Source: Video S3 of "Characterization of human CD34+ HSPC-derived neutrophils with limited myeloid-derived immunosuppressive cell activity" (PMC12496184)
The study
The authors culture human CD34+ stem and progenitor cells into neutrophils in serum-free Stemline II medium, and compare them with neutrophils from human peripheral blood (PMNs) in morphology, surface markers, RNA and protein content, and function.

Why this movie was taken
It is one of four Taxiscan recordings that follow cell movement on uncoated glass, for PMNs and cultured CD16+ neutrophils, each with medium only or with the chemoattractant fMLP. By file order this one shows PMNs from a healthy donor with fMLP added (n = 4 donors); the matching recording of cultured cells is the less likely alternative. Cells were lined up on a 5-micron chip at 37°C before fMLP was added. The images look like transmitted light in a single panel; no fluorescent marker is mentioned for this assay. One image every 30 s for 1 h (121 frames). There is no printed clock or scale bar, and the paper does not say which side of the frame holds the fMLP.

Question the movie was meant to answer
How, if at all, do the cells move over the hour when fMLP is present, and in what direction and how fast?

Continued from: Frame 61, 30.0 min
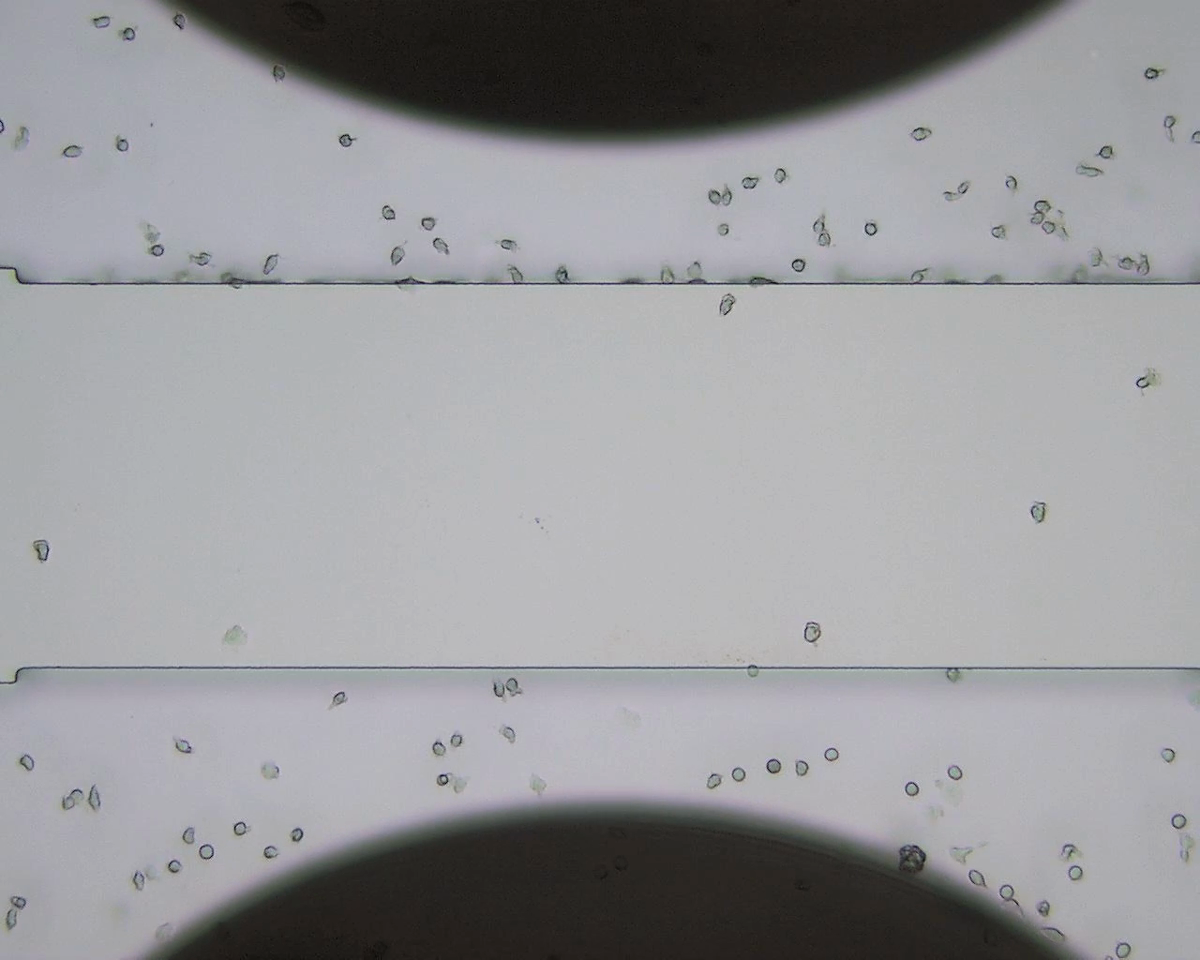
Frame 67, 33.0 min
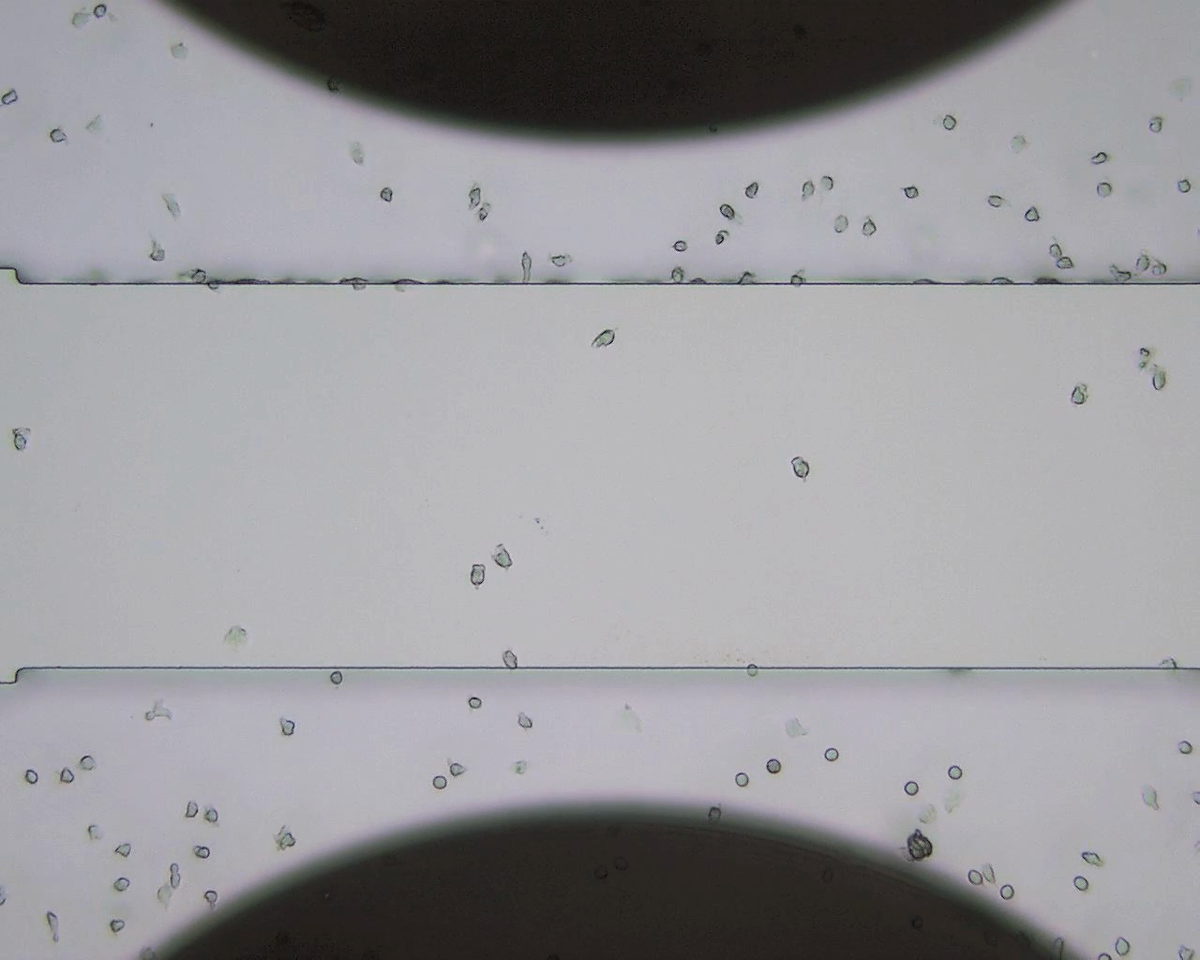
The neutrophils step up recruitment, and the newest recruits are the fastest climbers so far, so neither cue nor responsiveness has faded in a way that limits entry. Two adjacent cells cross the starting edge together by 31 min, separate slightly and climb abreast at about 31 µm/min, on the assumed 260 µm length; being close need not cost speed. The cell that entered by 29.5 min makes about 37. A third follows the pair inside by 33 min, while others touch the edge. The cell stalled there has thinned into a cap, probably spread on the step.

The older two recruits make 26-28 µm/min. One turns pale for about a minute and slows only slightly, so paleness need not mean lost polarity. The pale straggler still gains only about 6, even as a neighbour climbs up beside it.

At the far edge, the diagonal recruit exits by 30.5 min. A cell, possibly the same one, re-enters at 31 min and runs obliquely back at about 28 µm/min: motile, but poorly guided.

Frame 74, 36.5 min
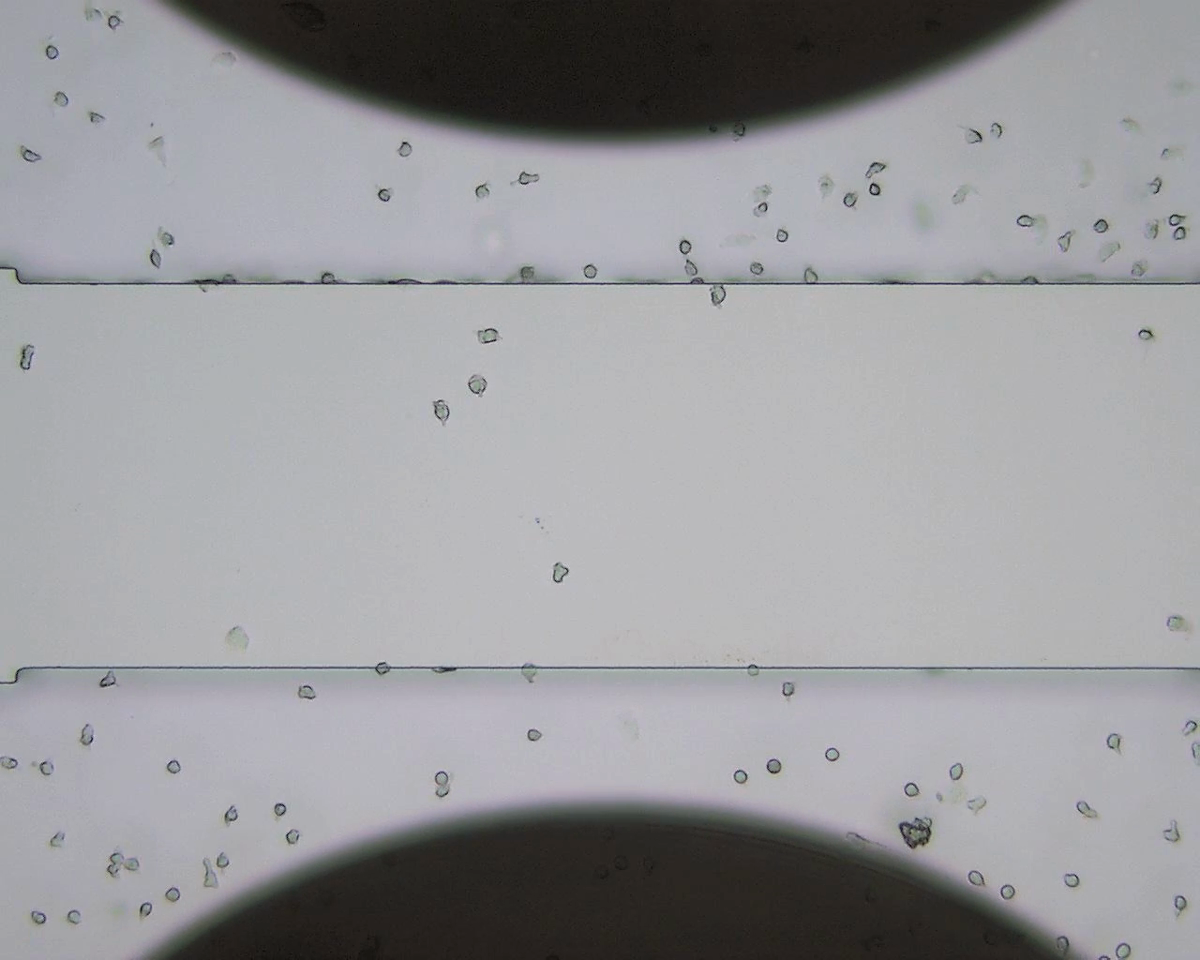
The neutrophils still read the cue on the terrace, but the latest recruits are not uniformly fast. The pair touches at 33.5-34 min and separates by 35 min with little loss of speed, averaging about 33 µm/min on the assumed 260 µm length, so contact alone need not slow them. The fastest recruit reaches just inside the far edge at about 37 µm/min.

The third recruit starts at about 25 µm/min, then stretches across its path and veers, cutting its forward gain to roughly 12. Another entrant stays pale and spread, gaining only about 8 µm/min. Others crowd the starting edge without entering.

The probable re-entrant now runs parallel to the far edge at about 22 µm/min, while the fastest recruit passes the same depth, well to its side, and keeps climbing. That leans toward altered responsiveness, perhaps FPR1 desensitisation, over a uniformly flat gradient there. Two other cells exit; their neighbour, probably the pale straggler, barely advances.

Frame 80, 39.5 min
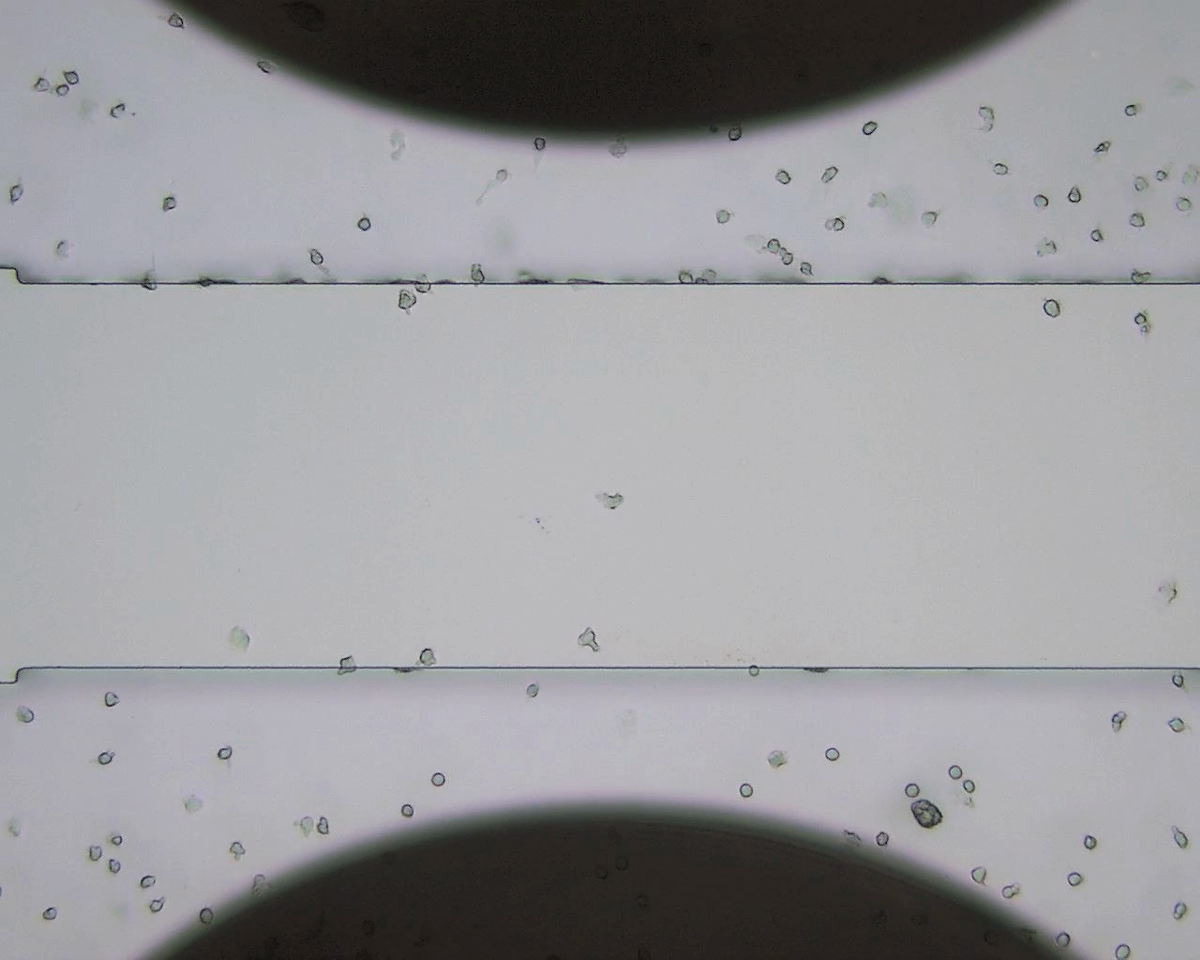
The neutrophils show that poor guidance near the exit can be temporary. The cell running sideways there, probably the earlier re-entrant, meets one of the fast pair at 37.5-38 min, then turns forward and straddles the far edge by 39.5. The pair member exits at about 39 min, and its partner, still climbing at about 25 µm/min on the assumed 260 µm length, is just inside. Lasting FPR1 desensitisation, which I favoured, therefore looks less likely in this cell; recovery, local cues or contact could explain the turn. Another cell re-enters at about 38.5 min and moves roughly 15 µm back inside.

The third recruit gains about 22 µm/min forward while slim, then slows as it spreads pale across its path, fitting loss of a single dominant front.

Recruitment continues. One cell slides along the starting edge at about 20 µm/min before turning inside by 39 min; two more are entering at the edge. The probable pale straggler gains only about 3 µm/min, so failure to exit is individual.

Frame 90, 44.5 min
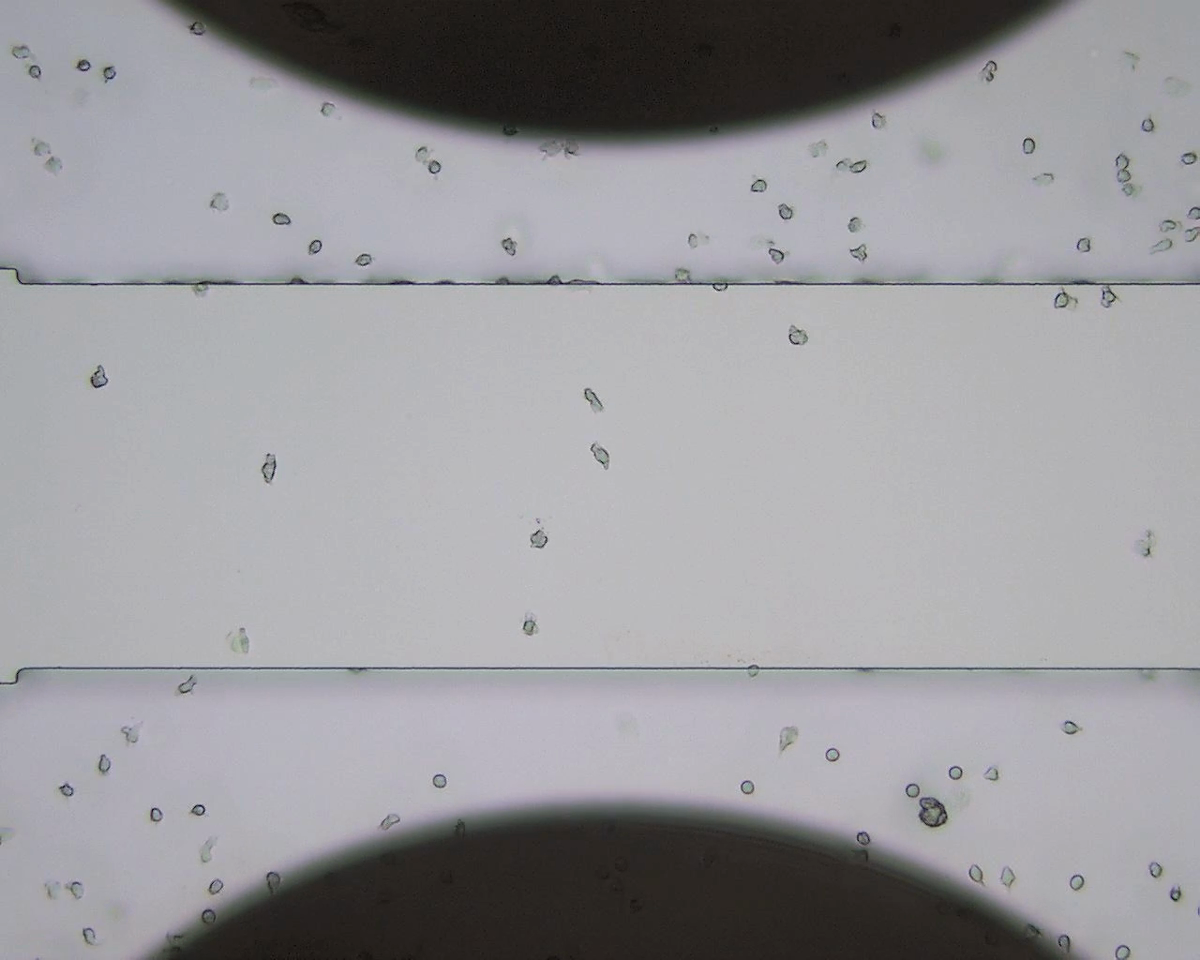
The neutrophils now use the terrace in both directions: recent recruits still climb, while a few cells from the far compartment crawl back in. One re-enters at about 40.5 min and goes some 60 µm deep by 44.5 min, at roughly 16 µm/min on the assumed 260 µm length. A second follows by 42 min and slows, and a third is inside at 44.5. The first is nearly level with a cell climbing elsewhere on the terrace, so depth alone does not set direction. Earlier exposure, through FPR1 desensitisation, may leave returning cells less guided; local secreted cues or persistent wandering are also possible.

The probable pale straggler climbs to within about 10 µm of the far edge at 43 min, yet lingers there instead of leaving, with the third returner beside it.

The cell that slid along the starting edge climbs at about 25 µm/min, and another recruit reaches 28. A third slants at 22, with only 16 forward. The cell that had spread across its path narrows and doubles its speed, from about 9 to 18 µm/min, again linking one dominant front to progress. A later entrant makes only about 8.

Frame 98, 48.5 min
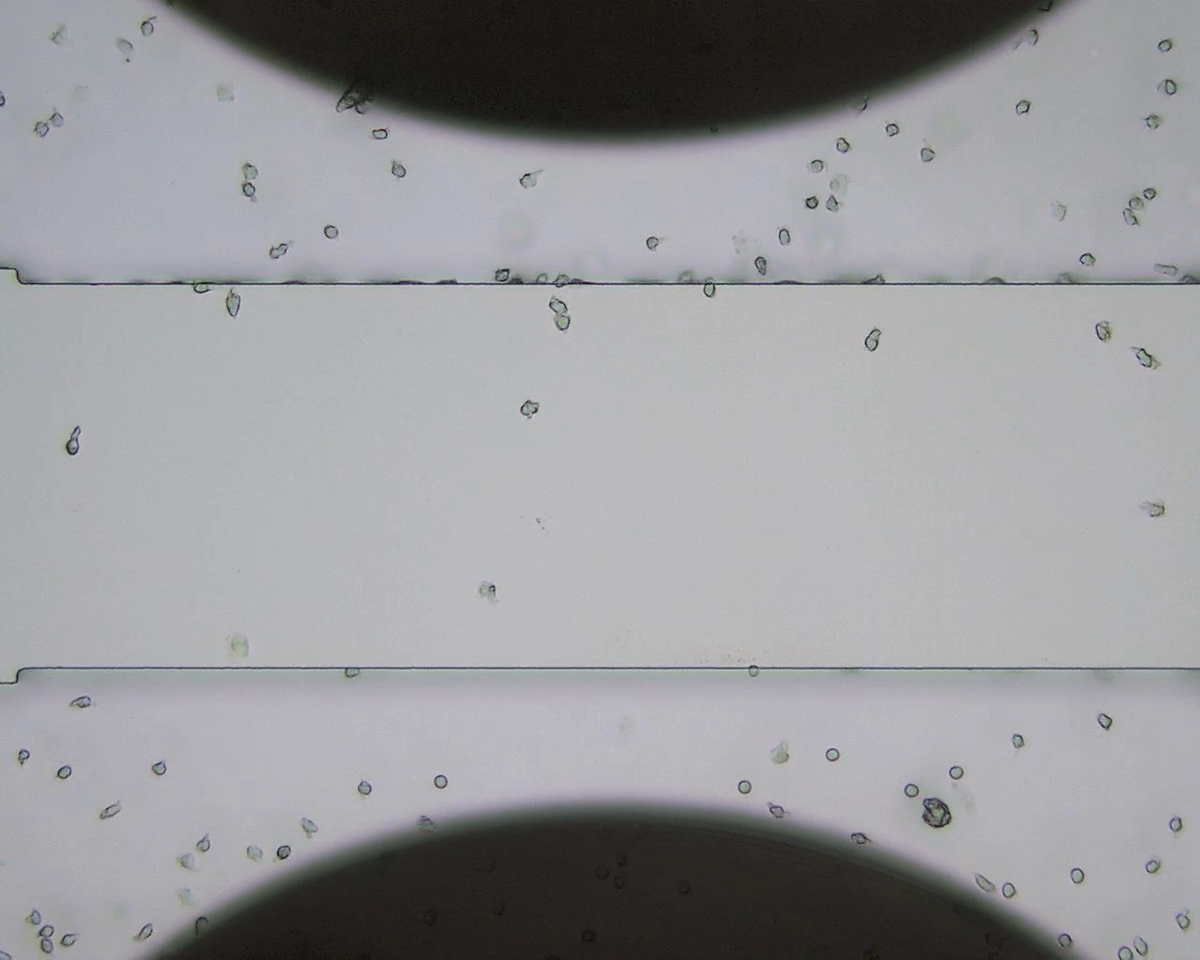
The neutrophils still climb, but reverse traffic now reaches much deeper, so the cue no longer directs every motile cell. The first re-entrant crawls on to about 105 µm inside at roughly 12 µm/min, on the assumed 260 µm length, a rounded body leading and a narrow tail behind. It ends slightly deeper than a recruit climbing elsewhere at about 22. Such persistence suggests stable reversed polarity, not brief wandering; altered receptor sensitivity or signals from cells behind are possible.

Other inward movements are less persistent: one returner runs obliquely inward, then along the edge, and begins turning back outward by 47-48.5 min. The pale straggler that had lingered just inside the far edge turns round without ever leaving the terrace. It and the newest returner beside it move inward, touch at 46.5-47 min and separate, reaching about 30 and 50 µm. Reversal therefore does not require having crossed, which points to a weaker local cue or failing polarity as well as to exposure beyond the edge.

One slim recruit climbs at about 27 µm/min. Another makes about 24 until it catches a slower cell at 47 min, then the touching pair advances at 16-19, so this contact may cost the follower speed. Two other pale stragglers gain only about 6. No new recruit enters.

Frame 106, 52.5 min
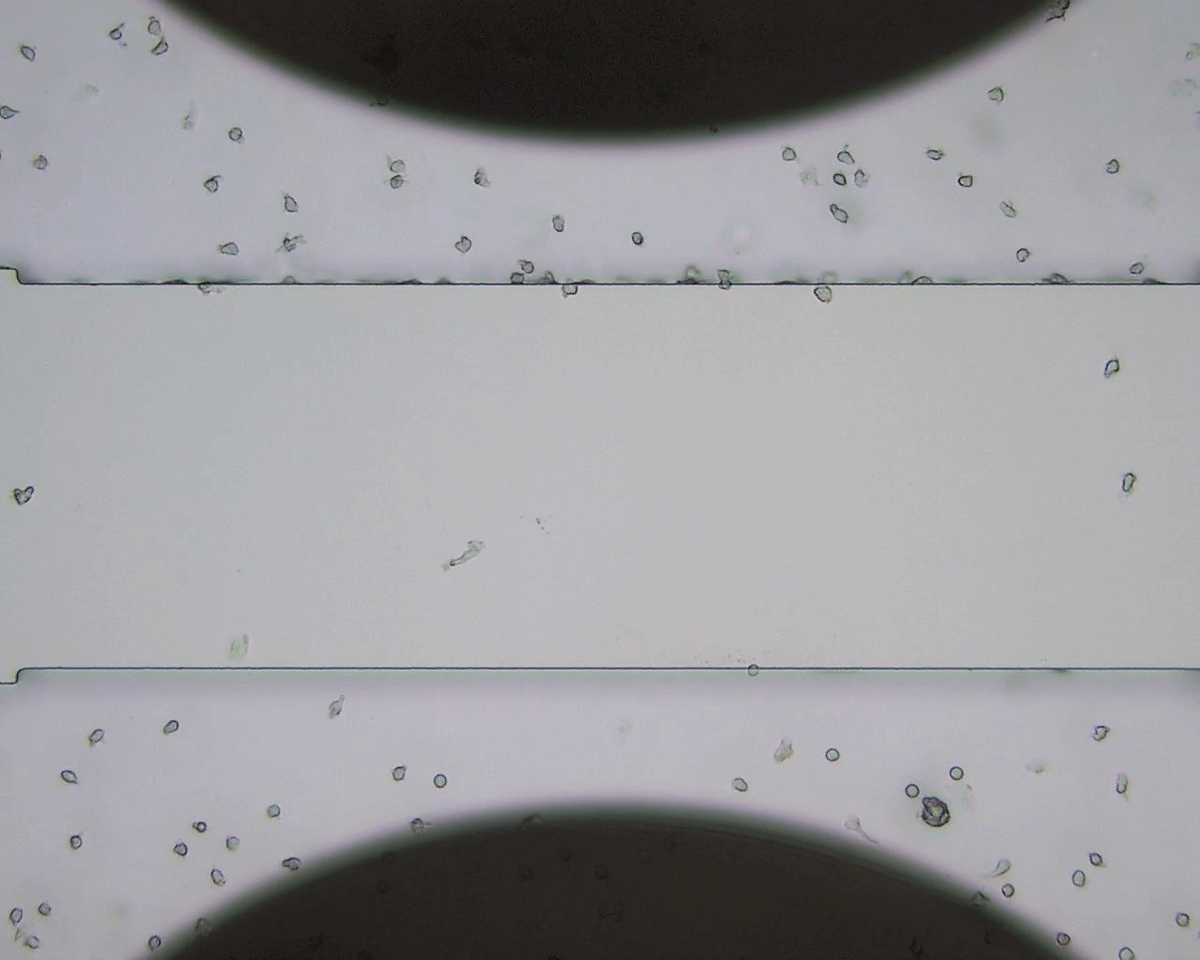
The neutrophils now leave the terrace faster than it refills, but the cue still guides those climbing. One recruit reaches the far edge at 52.5 min, averaging about 20 µm/min on the assumed 260 µm length, and the touching pair exits by 50 min without joining durably. The re-entrant that had begun turning outward leaves by about 51.5 min, so reversed movement can be undone.

The deepest re-entrant does not turn. It passes midway and slants to about 140 µm inside at roughly 12 µm/min, which strengthens the case for persistent, abnormally directed polarity. The straggler that turned back creeps inward at about 6 µm/min, while the returner that had touched it runs sideways out of view. At 52.5 min a cell flattened on the far step also turns in, well apart from the arriving recruit.

No recruit enters. A cell straddling the starting edge instead withdraws about 25 µm into the loading compartment by 52.5 min, perhaps because the cue there is weakening or its own polarity shifted. The two pale stragglers still climbing gain only about 5-6 µm/min: one compacts, but the other stretches thin, so compaction has not yet restored speed.

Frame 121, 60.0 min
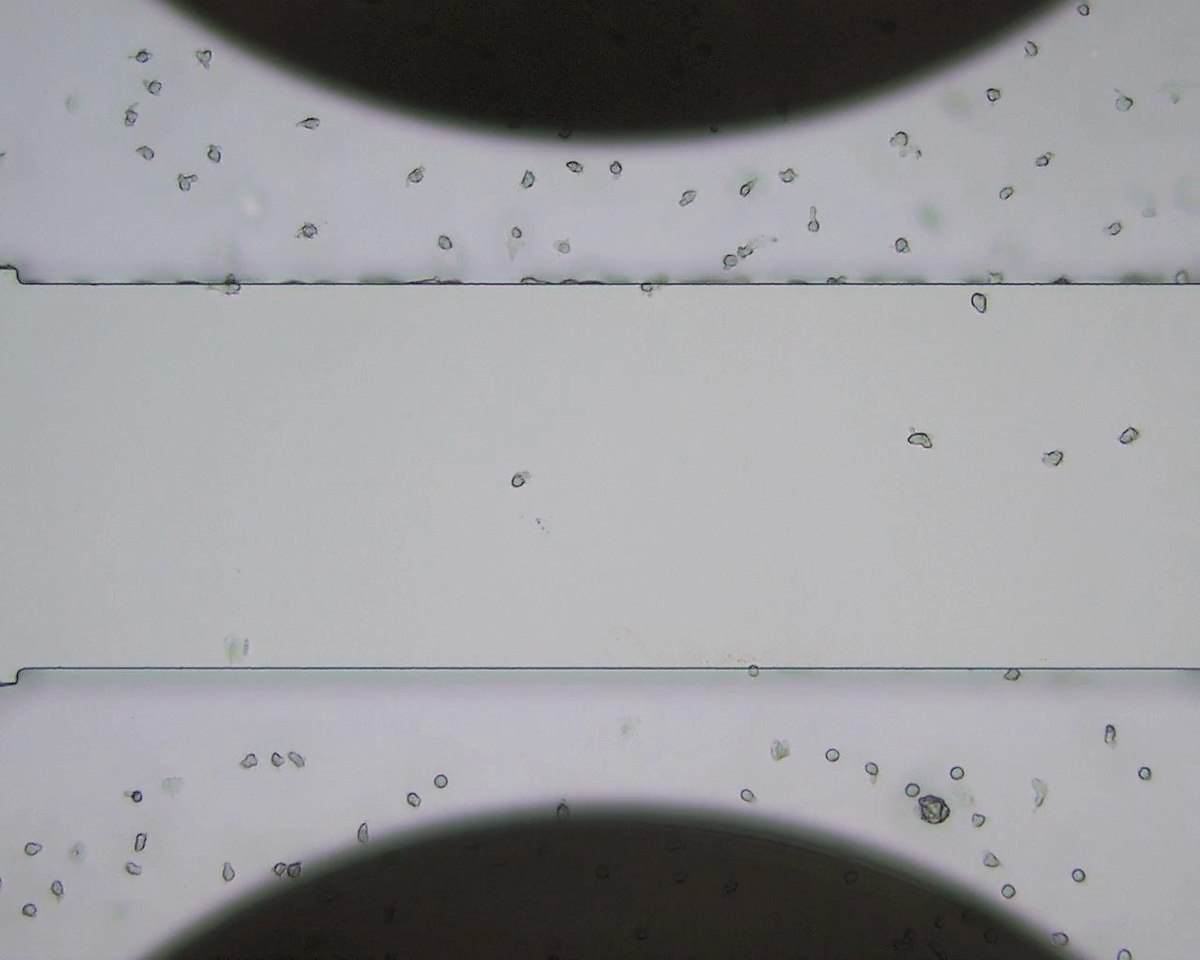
The neutrophils end the hour with little forward traffic: no recruit enters, and only two stragglers that came from the starting side still inch forward. Inward movement at least matches it. The cell that turned in from the far step splits into two joined lobes at 54 min, likely competing fronts, becomes compact, then reaches about 105 µm inside at roughly 13 µm/min on the assumed 260 µm length. The straggler that reversed near the exit creeps to a similar depth at about 6, and a fresh re-entrant appears by 60 min.

The deepest re-entrant keeps its oblique inward course until it crawls out of view sideways by 54 min, about 150 µm inside. Its reversed polarity thus held for some 13 min without a turn. The cue has probably decayed, though desensitisation or selective loss of the best responders remains possible.

The stretched straggler retracts its tail by 56 min and then averages about 11 µm/min along its path, supporting rear release as its brake. The compacted straggler instead slides mostly sideways, gaining only about 2 µm/min forward, so compaction alone does not restore guidance. The spread cell and the round edge cell never cross, so responsiveness differed between cells throughout.

